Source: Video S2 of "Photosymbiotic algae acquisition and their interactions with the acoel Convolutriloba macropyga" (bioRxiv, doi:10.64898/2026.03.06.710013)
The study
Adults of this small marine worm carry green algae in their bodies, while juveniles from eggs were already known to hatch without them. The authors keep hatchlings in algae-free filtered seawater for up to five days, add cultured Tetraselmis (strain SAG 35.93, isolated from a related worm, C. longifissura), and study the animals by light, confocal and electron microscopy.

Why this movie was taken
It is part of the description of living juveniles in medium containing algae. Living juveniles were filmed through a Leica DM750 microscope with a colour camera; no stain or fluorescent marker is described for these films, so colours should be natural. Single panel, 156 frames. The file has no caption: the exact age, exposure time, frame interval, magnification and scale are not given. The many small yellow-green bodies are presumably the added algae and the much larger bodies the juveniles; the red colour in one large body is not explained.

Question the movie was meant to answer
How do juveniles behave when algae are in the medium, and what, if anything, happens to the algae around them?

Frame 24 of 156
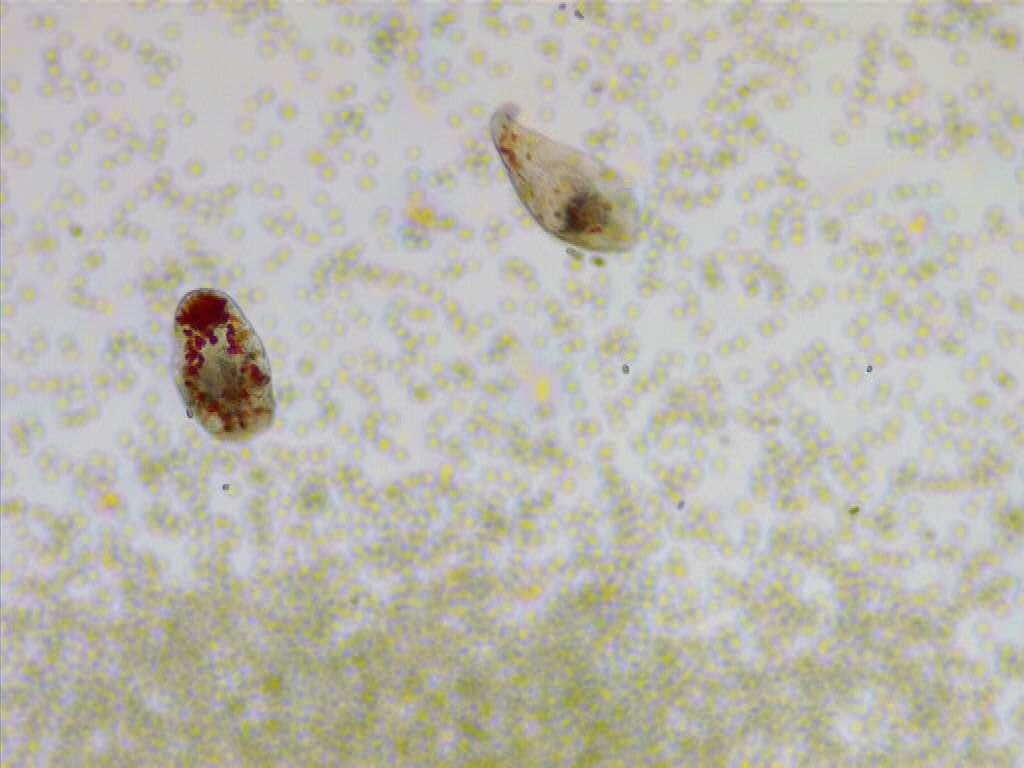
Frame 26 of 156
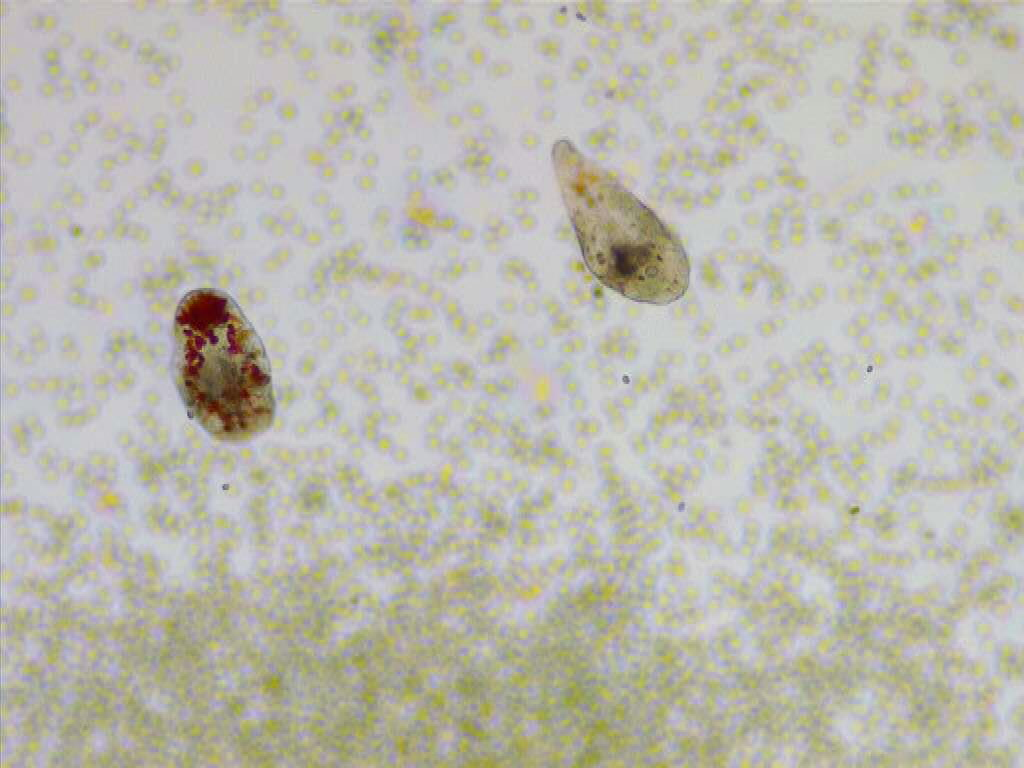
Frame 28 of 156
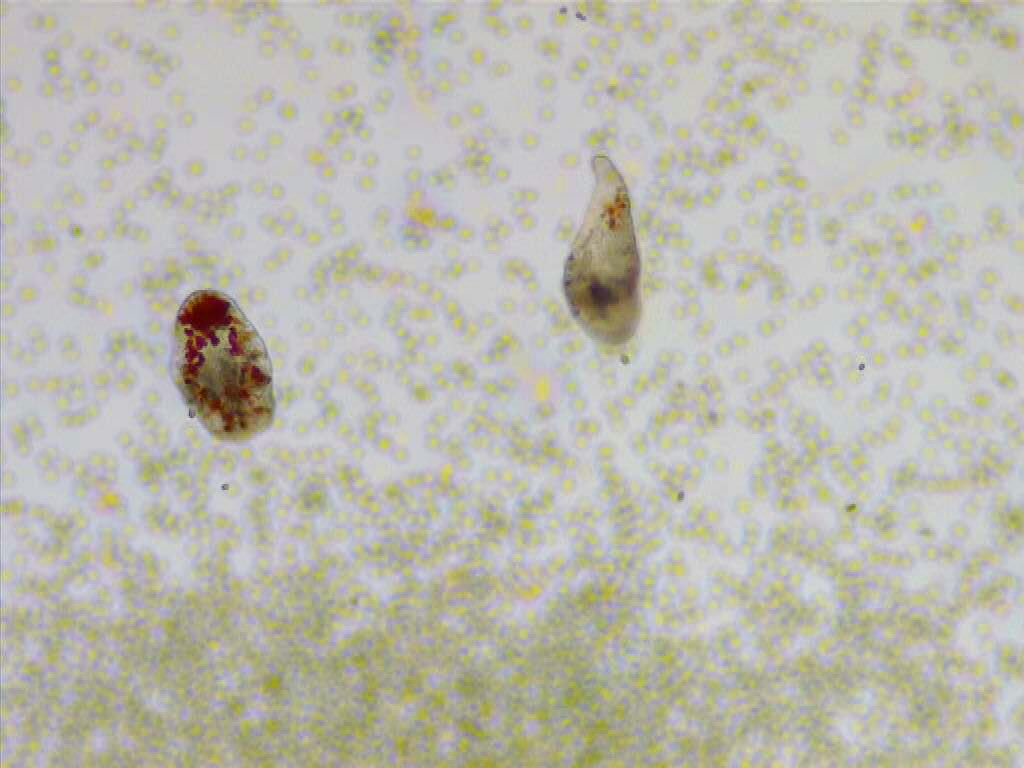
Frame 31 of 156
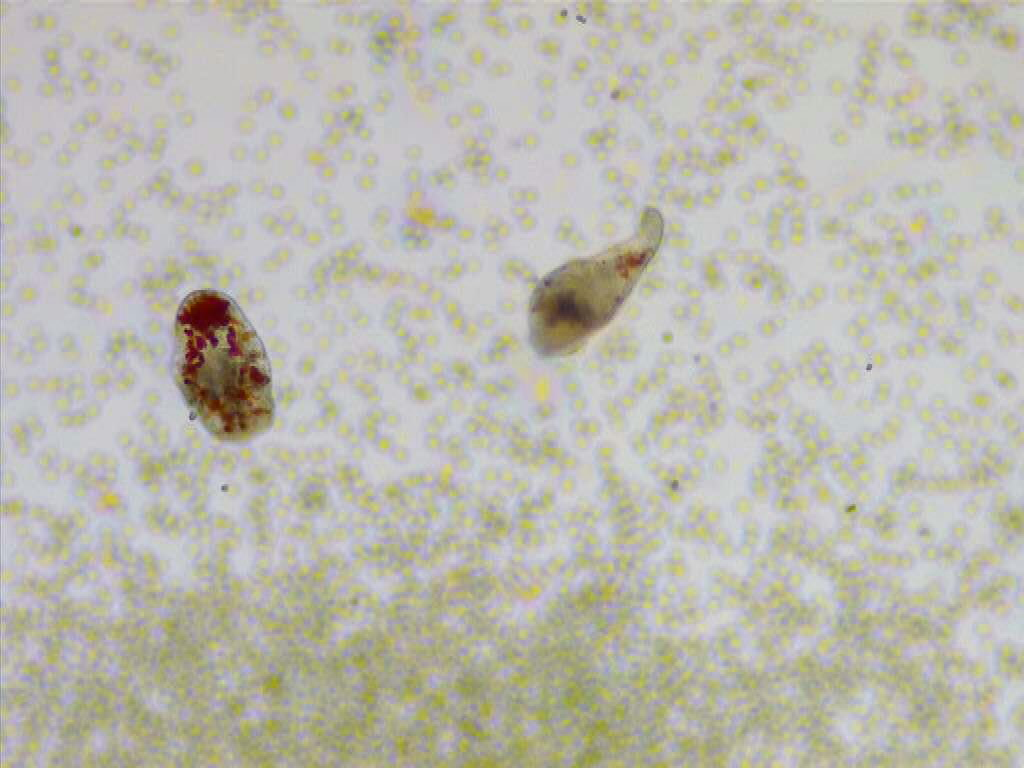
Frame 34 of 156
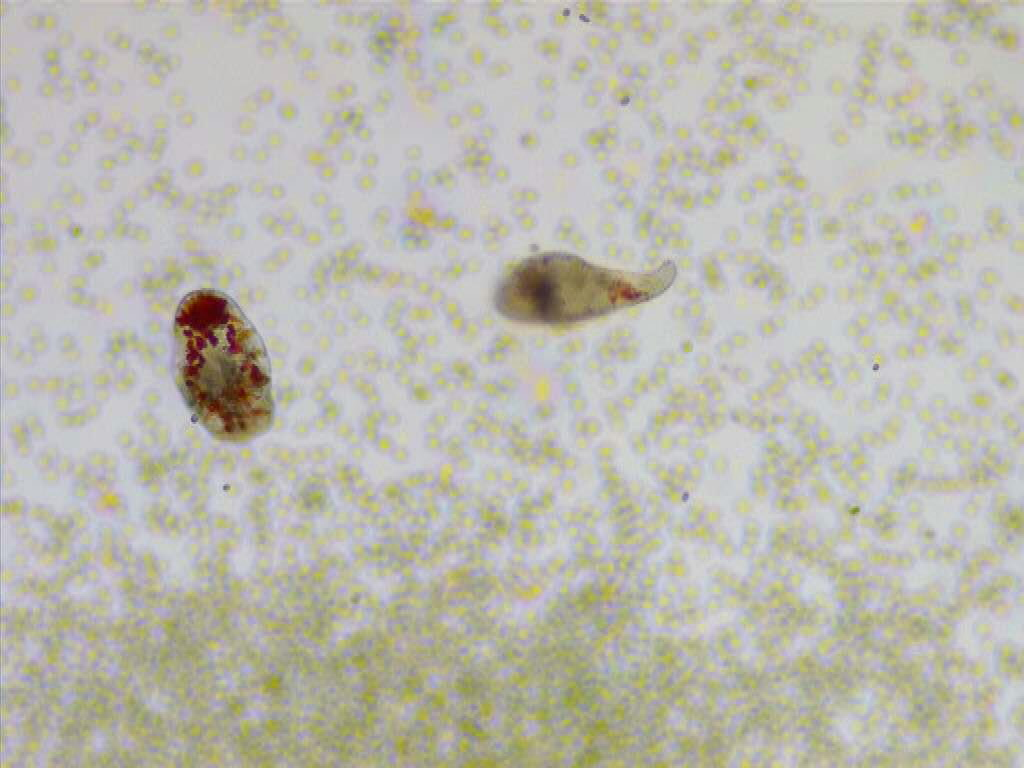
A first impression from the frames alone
One small algal clump seems to be pulled about, hidden, gathered into the tail-trunk concavity and left near the middle of the worm's circle. Seen: a loose greenish clump is disturbed as the broad end passes (24-27) and is covered from about frame 28. Several greenish bodies then line the inner flank near the tail (38-49), form a compact group in the tail concavity (54-76), and stay near the same place after the tail withdraws, loosening into distinct cells by 138-156. Inference: this is one group followed throughout, so the circling worm may concentrate nearby cells at the centre of its turn. That would be a small, unfinished version of the ventral amassing the authors describe. The notes treated these as separate uncovered algae. The identity is broken by the covered interval (28-36), so the link is plausible but unproven. If the cells move as a unit, mucus may hold them together.

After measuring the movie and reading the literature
Worm shuffles a ready-made four-cell algal clump
In one movie, a circling baby worm pushes aside a loose group of algal cells that was already there, turns around it and leaves it about 40 pixels away with four cells before and four after, so the movie shows a clump being moved, not seen to grow.

What cannot be settled comes first: the clump is hidden at frames 28-35, no mucus label exists, and growth of the large raft in Video S3 could not be measured because two segmentations failed. This report concerns one worm and one clump.

The first reader was right that a small greenish group is handled by the juvenile, and probably right that it is one group throughout. The further idea, that circling concentrates algae, is not supported in this clip.

The group does not begin at frame 24. Four green cells already lie below the tail in frame 1 and drift slightly for twenty frames. The worm's front meets them at frames 22-23 and pushes them ahead and aside. The worm then overrides them; cells reappear along its inner flank at frames 36-40.

The hidden interval is bridged by bookkeeping, not tracking. Around the clump, comparison of early and late images finds exactly five losses and five gains, in two separate windows. Four losses are the old site, four gains the new one 40-50 pixels away, and the fifth pair is a settled cell shifted 8-9 pixels. Four cells are also visible beside the tail at frames 46-52. Later, overlap reduces the resolvable peaks to two.

'Gathering into the tail concavity' is largely geometry: over frames 54-84 the group moves about 20 pixels while the worm moves further and bends round it. It ends inside the worm's loops but 35-40 pixels from either fitted centre.

One result leans the reader's way. Mean spacing falls from 18-21 to 16 pixels and the spread continues to shrink before one cell leaves. That spacing lies within undisturbed quartets, and four tumbling cells seen in projection can appear tighter, but slight real tightening remains possible.

In Video S1 another clump is swept about 210 pixels along a juvenile with unchanged spread. Video S4, without worms, contains clumps, and the paper shows daughter cells sharing a parent theca. Worm mucus is therefore not needed for cohesion, though it is not excluded. Contact or ciliary flow as the moving force is untested.

The preprint already states that circling amasses algae ventrally and cites Videos S2 and S3. None of the five figures opened shows clump handling. The literature passages read report ingestion of free algae by another acoel and worms gathering one another. What remains is a small qualification: in S2 a ready-made clump is displaced, four cells before and four after. Counting cells entering and leaving clumps over minutes, in several juveniles with a worm-free control, would decide whether amassing begins this way.

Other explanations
1. Circling concentrates nearby cells (the reader's reading). For: the group ends inside the loops; pair distance falls about 10-25%; Rg falls to about 7. Against: 4 in, 4 out; the group is 35-40 px off the fitted centres; final spacing is at about the 8th percentile of floor quartets, tight but not outside them, and tumbling in projection can mimic tightening. About 10% in this clip.
2. Different algae uncovered after the pass. Against: nothing at the new site at frames 9-20, old site empty afterwards, no unmatched loss nearby. About 5%.
3. Worm mucus holds the cells. For: they move roughly together, and the tail was already close in frame 1, so earlier mucus is possible. Against: worm-free clumps, and one cell later leaves. About 15% as a contributor; needs a mucus label.
4. Focus or compression artefact. Zero drift and low change far from the worm (std 4-7) reject it for the displacement; focus does affect frames 151-156.

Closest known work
Nearest: the source preprint 10.64898/2026.03.06.710013 (passages read), which reports circling and ventral amassing for this very movie. What is left: in S2 the clump is ready-made and its count does not rise (4 to 4, one clump).
PMC4183113 (passages read): Symsagittifera roscoffensis juveniles ingest free algae; mentions host mucus; no clump handling in those passages.
PMC6083728 (passages read): circular milling gathers S. roscoffensis worms, not algae.
PMC12849515 (passages read): C. macropyga adults and algae-free juveniles; no algal feeding behaviour found.
PMC10179368, PMC9470844 (search openings only): cell groups formed by Chlamydomonas, a different genus.
Shannon & Achatz 2007 and Bartolomaeus & Balzer 1997, cited for funnel feeding: not opened.

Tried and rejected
Missing test, named first: whether the S3 raft grows. Two segmentations failed: a check gave scattered values, and in a check the outlines missed most of the raft and caught worm edge (139-769 px, no trend to trust). By eye it is large in frame 1 and still present at 501; no growth claim is made either way.
Automatic S1 tracking lost the clump on contact; positions seeded by eye were then measured; after frame 591 the window clips it.
Cell peaks at frames 38-60 are unreliable at the worm's edge, so those counts are by eye.
Whole-frame gains and losses (56 and 61) mix jostled settled cells with drifting particles and were not used.
Not possible here: a mucus label, a physical scale or time, replicate juveniles, tracking through frames 28-35.

